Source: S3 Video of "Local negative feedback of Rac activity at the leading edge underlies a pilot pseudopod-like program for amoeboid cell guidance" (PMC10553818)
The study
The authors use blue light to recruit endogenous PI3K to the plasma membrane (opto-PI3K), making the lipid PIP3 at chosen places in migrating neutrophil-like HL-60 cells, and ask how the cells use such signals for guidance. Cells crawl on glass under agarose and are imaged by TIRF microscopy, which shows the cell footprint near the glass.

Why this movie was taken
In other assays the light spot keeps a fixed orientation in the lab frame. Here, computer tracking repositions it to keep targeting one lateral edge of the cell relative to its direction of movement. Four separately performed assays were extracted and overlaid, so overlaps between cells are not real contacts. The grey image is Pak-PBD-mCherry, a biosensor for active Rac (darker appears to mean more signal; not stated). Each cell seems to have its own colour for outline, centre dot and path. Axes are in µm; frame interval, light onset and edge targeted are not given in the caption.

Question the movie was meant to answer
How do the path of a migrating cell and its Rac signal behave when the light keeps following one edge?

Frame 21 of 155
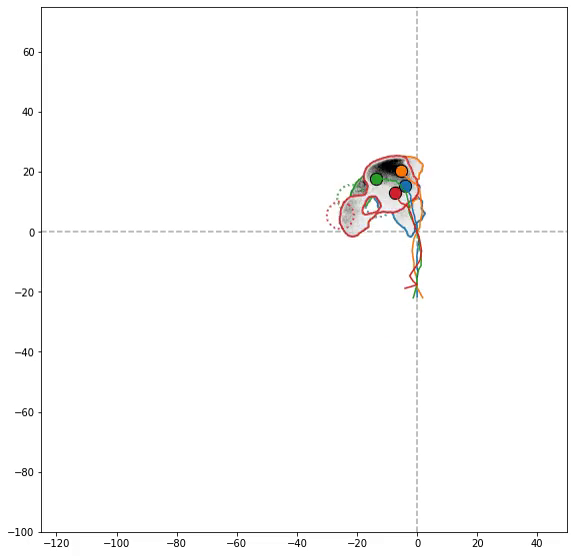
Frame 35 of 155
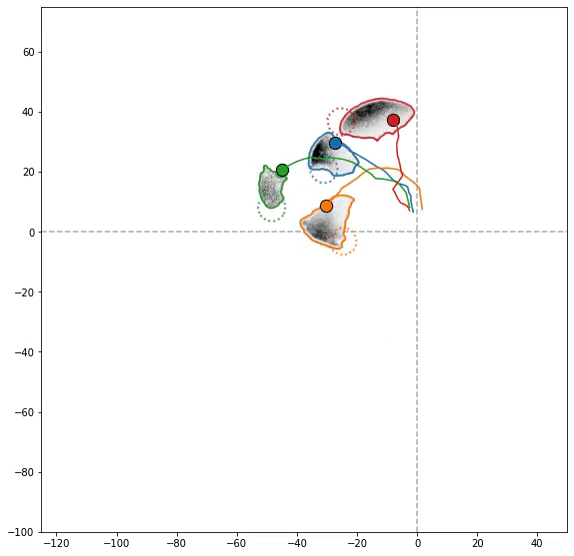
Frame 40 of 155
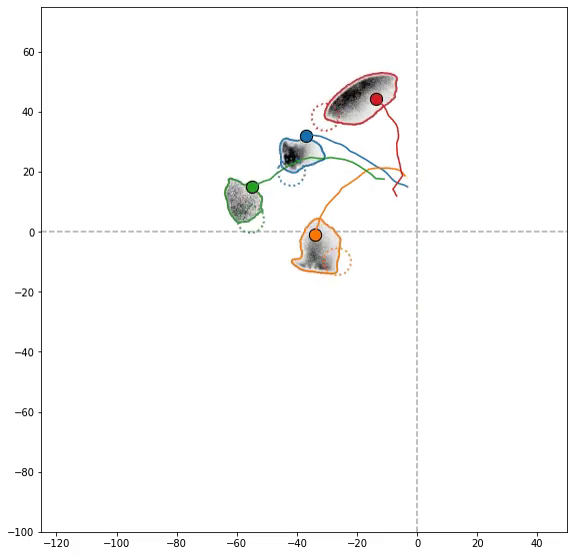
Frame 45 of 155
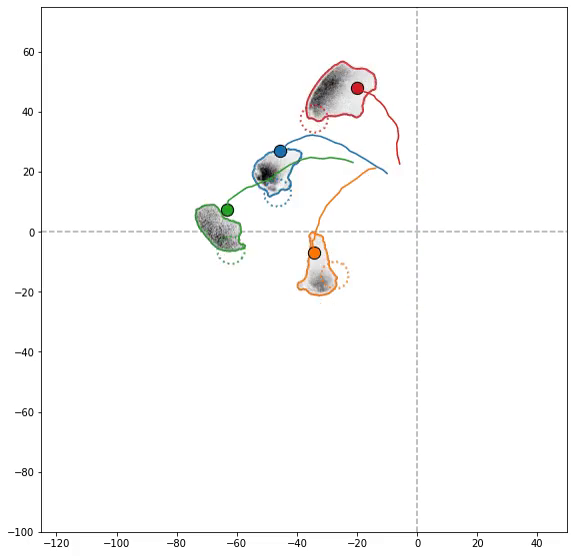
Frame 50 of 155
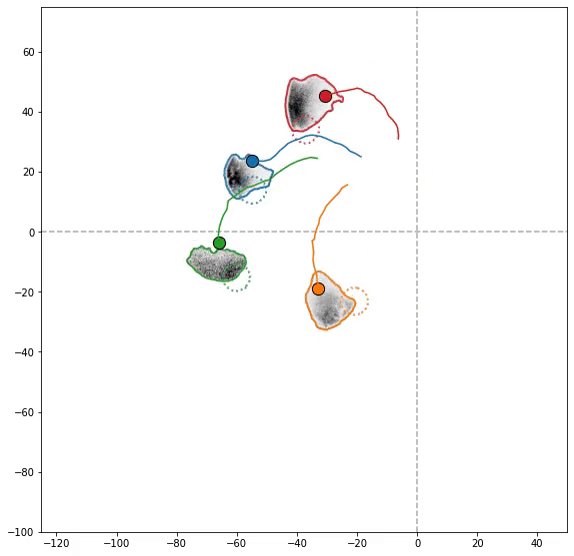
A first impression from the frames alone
A fast first turn is followed by a long, poorly responsive period and then recovery. Seen: this cell is the first to turn back, going from upward to obliquely down by about frame 35. From about 40 to 76 its path changes by only roughly 30 degrees although the spot stays at its flank, its Pak-PBD is mostly weak, and lit lobes at 49-50, 58 and 71 fail. It later turns readily (76-84 and 98-150). Inference: a strong first response may leave slow, reversible desensitization that the whole-movie conclusion 'the response did not wear out' hides. Alternatives are a low-Rac state, poor spot overlap or cell-to-cell variation.

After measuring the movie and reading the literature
One steered cell stops turning, then resumes
One of four crawling neutrophil-like cells, lit continuously on its left side, stopped turning for about three minutes and then resumed, but the other three cells give no sign that a strong first turn is what causes such a pause, and its cause remains untested.

The test that would settle the proposed cause, first-turn size against later turning in many cells with PIP3 recorded, cannot be run on this movie. With four cells, the available evidence goes against it.

Light follows the left flank of four separately recorded cells. The first reader saw one, orange, turn fast, run nearly straight, then turn again, and suggested that a strong first response leaves slow, reversible desensitization.

The pause is real. From frame 40 to 76, about 190 s at an inferred 5.25 s per frame, the path direction stays between -92 and -75 degrees, and the outline centroid agrees. Orange then turned to -15 degrees by frames 84-92. The spot kept covering the footprint by about half, though it sat more laterally during the pause, 87 degrees from heading against 65 before and 70 after. That is roughly what a flank-following rule gives in a straight run, but placement is not fully excluded.

The explanation fails on the other cells. Of the two with a large first turn, only orange paused: green turned 124 degrees against 145, then 225 more over frames 40-76. Red turned least at first, then well, and paused as long in frames 66-102. Blue had a shorter slow spell. Shuffling each cell's turn steps makes orange's pause borderline unusual (p 0.03-0.09, uncorrected) and the others ordinary. One block correlation, at 30 frames, is strongly negative but within the shuffled range.

I tested what the lit flank does. In the pause it gained 4.3 square micrometres per frame against 8.4 in turning phases, which could favour reduced responsiveness. But the opposite flank was also low (3.1), and turning resumed at 77-92 with gain and Rac signal just as low. This also went against my own first idea that turning depends on keeping lit lobes, which I dropped.

The paper says only that cells turn continuously. Fig 5D shows 2-min turning rates from near zero up; orange's slowest window is slightly below that. S11 shows that lit-side PIP3 rises poorly in a minority of cells, so weak input is possible. The 89 s Rac recovery was measured in darkness in latrunculin-treated cells. In receptor-stimulated HL-60 cells many local inputs also fail.

Seen: the pause, and its lack of link to the first turn in four cells. Untested: its cause. I judge ordinary fluctuation most likely (60%), a weakly protruding low-Rac state 17%, desensitization 10%, placement 10%, drawing artefact 3%.

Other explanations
(1) Slow desensitization set by a strong first response (~10%). For: timing in orange; lower lit-flank gain in the stall; the 30-frame block correlation is strongly negative (-0.70, shuffled mean -0.33, 95% -0.75 to 0.15) though inside the shuffled range (12 blocks); local Rac inhibition with 89 s recovery half-time in latrunculin-treated undifferentiated cells (S8). Against: green turned 124 deg first and then 225 deg over 40-76; red turned 32 deg first, then 182, and stalled later; block correlations at 12 and 20 frames 0.04 and -0.21, inside the shuffled range; mirror flank gain is also low, so the loss is not specific to the lit side; light never goes off, so S8 recovery in darkness does not transfer directly. n = 4.
(2) Low-Rac, weakly protruding state of the whole cell (~17%). For: PBD 84 to 66; both flanks gain less. Against: PBD (61) and gain (4.3) are as low while turning resumes at 77-92. Display scaling and bleaching unknown.
(3) Spot placement (~10%). For: spot sits more laterally in the stall (87 deg) than before (65) or later (70, 52). Against: overlap unchanged; near 90 deg is what a flank-targeting rule gives in a straight run, and lag behind a turning heading lowers the angle (inference). The same geometry confounds the gain comparison, since a more forward spot covers more of the front.
(4) Path-drawing artefact (~3%): dot sits up to ~5 um off the centroid, but both show the plateau. 
Lower PIP3 production cannot be excluded.

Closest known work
Nearest: PMC10553818 (opened, source): same cells and stimulus, local Rac adaptation, spread of turning rates (Fig 5D); does not describe pauses within a continuously edge-lit cell. Left as new: only that description, in 4 cells. PMC8595366 (opened in passages): optogenetic receptor input in HL-60; most transiently stimulated cells do not respond and some respond without reversing, attributed to pre-existing polarity and myosin II. Same: variable success of a local input. Differs: receptor, rear, channels. PMC12874148 (opened in passages): Rac-inhibitor model of the Town and Weiner experiments with sampled cell variability; passages read describe no pauses. PMC3310873 and PMC10150694 (abstracts only): pseudopod memory in Dictyostelium; competing fronts in HL-60.

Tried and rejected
Rejected after testing: that turning depends on retention of lit lobes (see above). First tracking script gave no output; the second stopped while printing but its tracks were complete. First ring search locked on outlines and was replaced; it works for orange and red, few spots in blue (21) and green (12). Left-right PBD asymmetry in orange is -0.13 in the stall, -0.16 while turning at 26-39 and -0.04 at 73-90; it correlates with the next turn (r = 0.44 orange, 0.37 red) but shares heading error, so it is not used, though it could mean Rac position matters. Overlaps leave outlines incomplete in blue, green and red, so PBD and protrusion results rest on orange (red: 14 usable frames of its stall).

